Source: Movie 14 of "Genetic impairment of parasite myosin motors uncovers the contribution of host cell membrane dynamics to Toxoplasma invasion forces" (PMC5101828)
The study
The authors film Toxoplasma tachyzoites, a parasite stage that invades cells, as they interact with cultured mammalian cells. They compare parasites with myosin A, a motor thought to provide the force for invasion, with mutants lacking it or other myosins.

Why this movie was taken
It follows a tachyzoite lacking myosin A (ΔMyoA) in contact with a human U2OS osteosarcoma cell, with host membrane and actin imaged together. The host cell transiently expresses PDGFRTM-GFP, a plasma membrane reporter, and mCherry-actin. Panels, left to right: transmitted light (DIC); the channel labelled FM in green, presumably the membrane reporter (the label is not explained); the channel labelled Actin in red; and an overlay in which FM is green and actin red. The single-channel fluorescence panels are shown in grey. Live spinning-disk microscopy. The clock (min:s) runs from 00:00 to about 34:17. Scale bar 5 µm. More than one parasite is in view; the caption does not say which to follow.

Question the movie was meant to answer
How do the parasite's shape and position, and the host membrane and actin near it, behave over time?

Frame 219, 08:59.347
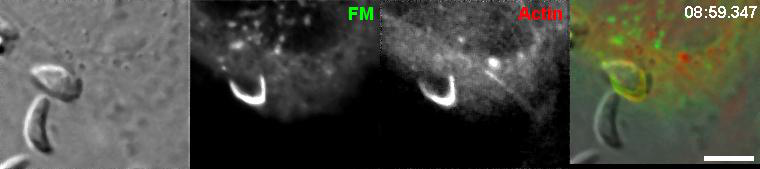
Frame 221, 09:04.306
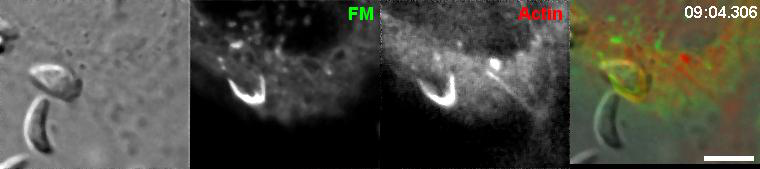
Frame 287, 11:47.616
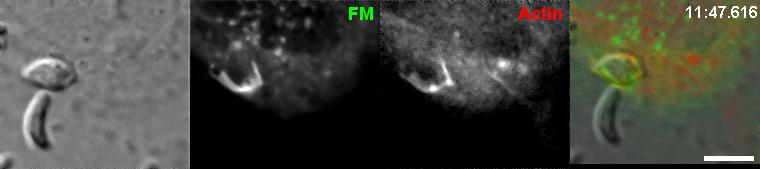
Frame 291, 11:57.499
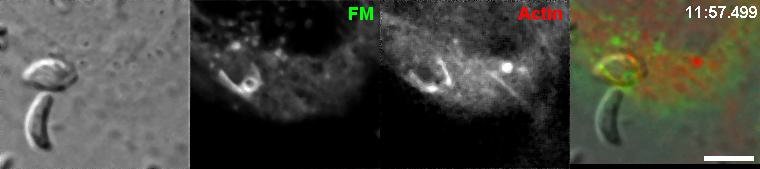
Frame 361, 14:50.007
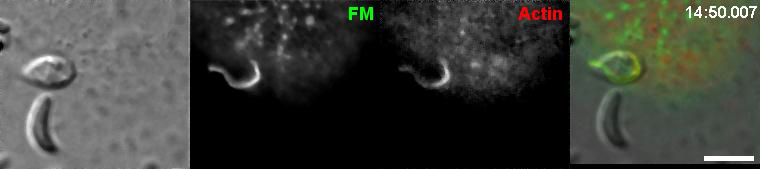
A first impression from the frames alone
Round membrane-lined compartment forms in the cup base and is seen again when focus drops. Seen: at about 9:14-9:34 the smooth cup base gains a round gap bordered by membrane reporter with bright actin around it (clear at 9:43 and 10:43); it leaves the plane by about 11:22, and a complete membrane ring with a dark lumen appears at the same place when focus drops at 11:52-11:57. It is gone from this plane by about 12:51. Inference: its place and depth fit a membrane tunnel or invagination running beneath the parasite tip, cut end-on. This would be a trace of attempted entry without the parasite body following. A macropinosome formed by closure of the actin fold, or a pleat, remains possible. The ring lacks an equally bright actin shell at 11:57 although actin surrounded it earlier, so it may have shed its coat.

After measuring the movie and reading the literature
Host membrane ring at a trapped parasite's tip
In one movie of one Toxoplasma parasite that cannot push its way in, a micron-sized closed ring of host membrane, partly lined by actin, forms at the base of the host cup holding it; the authors arrow this ring in their own figure as a tight membrane fold around the parasite's front end.

No z-stack, parasite marker, junction marker or fluid tracer exists for this event, so the shape, sealing and content of the ring are untested. What follows is one ring, in one parasite, in one movie.

A tachyzoite without its main motor sits with one pole in a cup of host membrane and actin. Near nine minutes the cup is a smooth U. Over roughly 25 s its inner face grows prongs around a notch, and these meet to make a closed ring. A ring score that idles at 9-19 climbs to 111-130 at frames 245-253; the membrane circle is about 1.0-1.2 µm across with a lumen of about 0.6 µm. Actin lines part of it. It fades, and at 11:52-11:57, when focus steps, a complete membrane ring of similar size appears within about half a micron; it is gone by about 12:37. The first reader's description stands, with cautions: focus or display steps bracket the episode and saturation thickens the earlier rim.

The best reading, about 55%, is a narrow host-membrane fold or tunnel at the trapped tip, cut across. Rings around a trapped apex appear in 2 of 2 failed-entry movies with readable membrane, Movies 19 and 18. Against this, the Movie 19 rings are larger, about 1.4-1.6 µm, and are the sleeve around the parasite; a smaller ring inside the sleeve wall was clear in 0 of 5 other movies. The sampled frames of the productive entry, Movie 9, lack one.

The ring is not new. The authors chose this moment for Fig. 6d: at 10:06 a red arrow marks it in membrane and a green arrow in actin, described as a narrow fold around the parasite's apex delineated by F-actin. Fig. 8 shows the related tubes.

The content stays open. The authors take it to be the parasite's tip; the first reader allowed an empty pocket. DIC leans slightly towards fluid, against the authors: shading across the ring runs opposite to the parasite body, but the parasite's edge lies there and registration is weak. A fluid pocket is possible, about 25%. 'Shed its coat' is not shown: actin at the later ring is dim (132 against cytosol 158), but the comparison spans a focus change, the early rim was already incomplete, and an actin-bounded hole persists.

Conclusion: observation confirmed, interpretation partly supported, ring already published for this movie. Left unreported are the prong-wise closure and the second sighting, each seen once. Cause and mechanism are untested. A z-stack with a parasite surface marker and fluid-phase dextran would settle the content.

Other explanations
(1) Macropinosome or fluid pocket closed by the actin fold: about 25%. FOR: prongs close over a notch in about 25 s; actin-rich, then no bright actin at the membrane radius (132 against cytosol 158); reversed DIC shading; shrinks and vanishes by about 12:37. AGAINST: it stays joined to the cup wall and does not travel inward; the actin comparison spans a focus change and an actin-bounded hole persists; the paper found forming vacuoles not associated with dextran compartments, though that did not test an empty pocket beside a failed parasite. Sealing untested. (2) Ring gripping a parasite bleb or pinched apical segment: about 10%. FOR: parasites almost split at the junction in Fig. 6c; a bleb appears later, by 20:35, on the same side. AGAINST: no parasite-like relief in the ring; the bleb comes about 9 min later. (3) Pleat of a sheet passing through focus, no lumen: about 5%. FOR: focus steps bracket the episode. AGAINST: full membrane rim at two focus settings. Undecided: about 5%.

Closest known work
Nearest, opened: PMC5101828 (source). Same movie, same ring, arrowed at 10:06 and read as a membrane fold around the parasite apex. Left as new: only the stepwise prong-to-ring closure and the second sighting at 11:52-11:57, in one event, plus the open question of content. PMC4316648 (opened, passages): toxofilin mutants disengage from a host membrane invagination that resorbs when entry fails; same kind of abortive infolding, no small ring in an actin cup in the passages read. PMC3954763 (opened, passages): myoA knockout entry is stop-and-go and often stalled, host actin proposed to help; no host-membrane ring in the passages read. PMC6893294 (abstract only): junction ring and constriction in entry, about parasite F-actin. PMC4179697 (abstract only): closure of macropinocytic cups, the template for rival 1.

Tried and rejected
Noise or compression artefact: rejected, the ring is in two reporters over many frames. Refocus alone creating the ring: not sufficient, since closure is gradual after the step at 221, though slow z drift remains. DIC to decide content: run, suggestive of fluid, not decisive. Actin shedding as a timed event: rejected as a measurement, because it is made across a focus change, the early rim was already incomplete, and an actin-bounded hole persists. Exact repeat in other movies: looked for, not found (0 of 5).

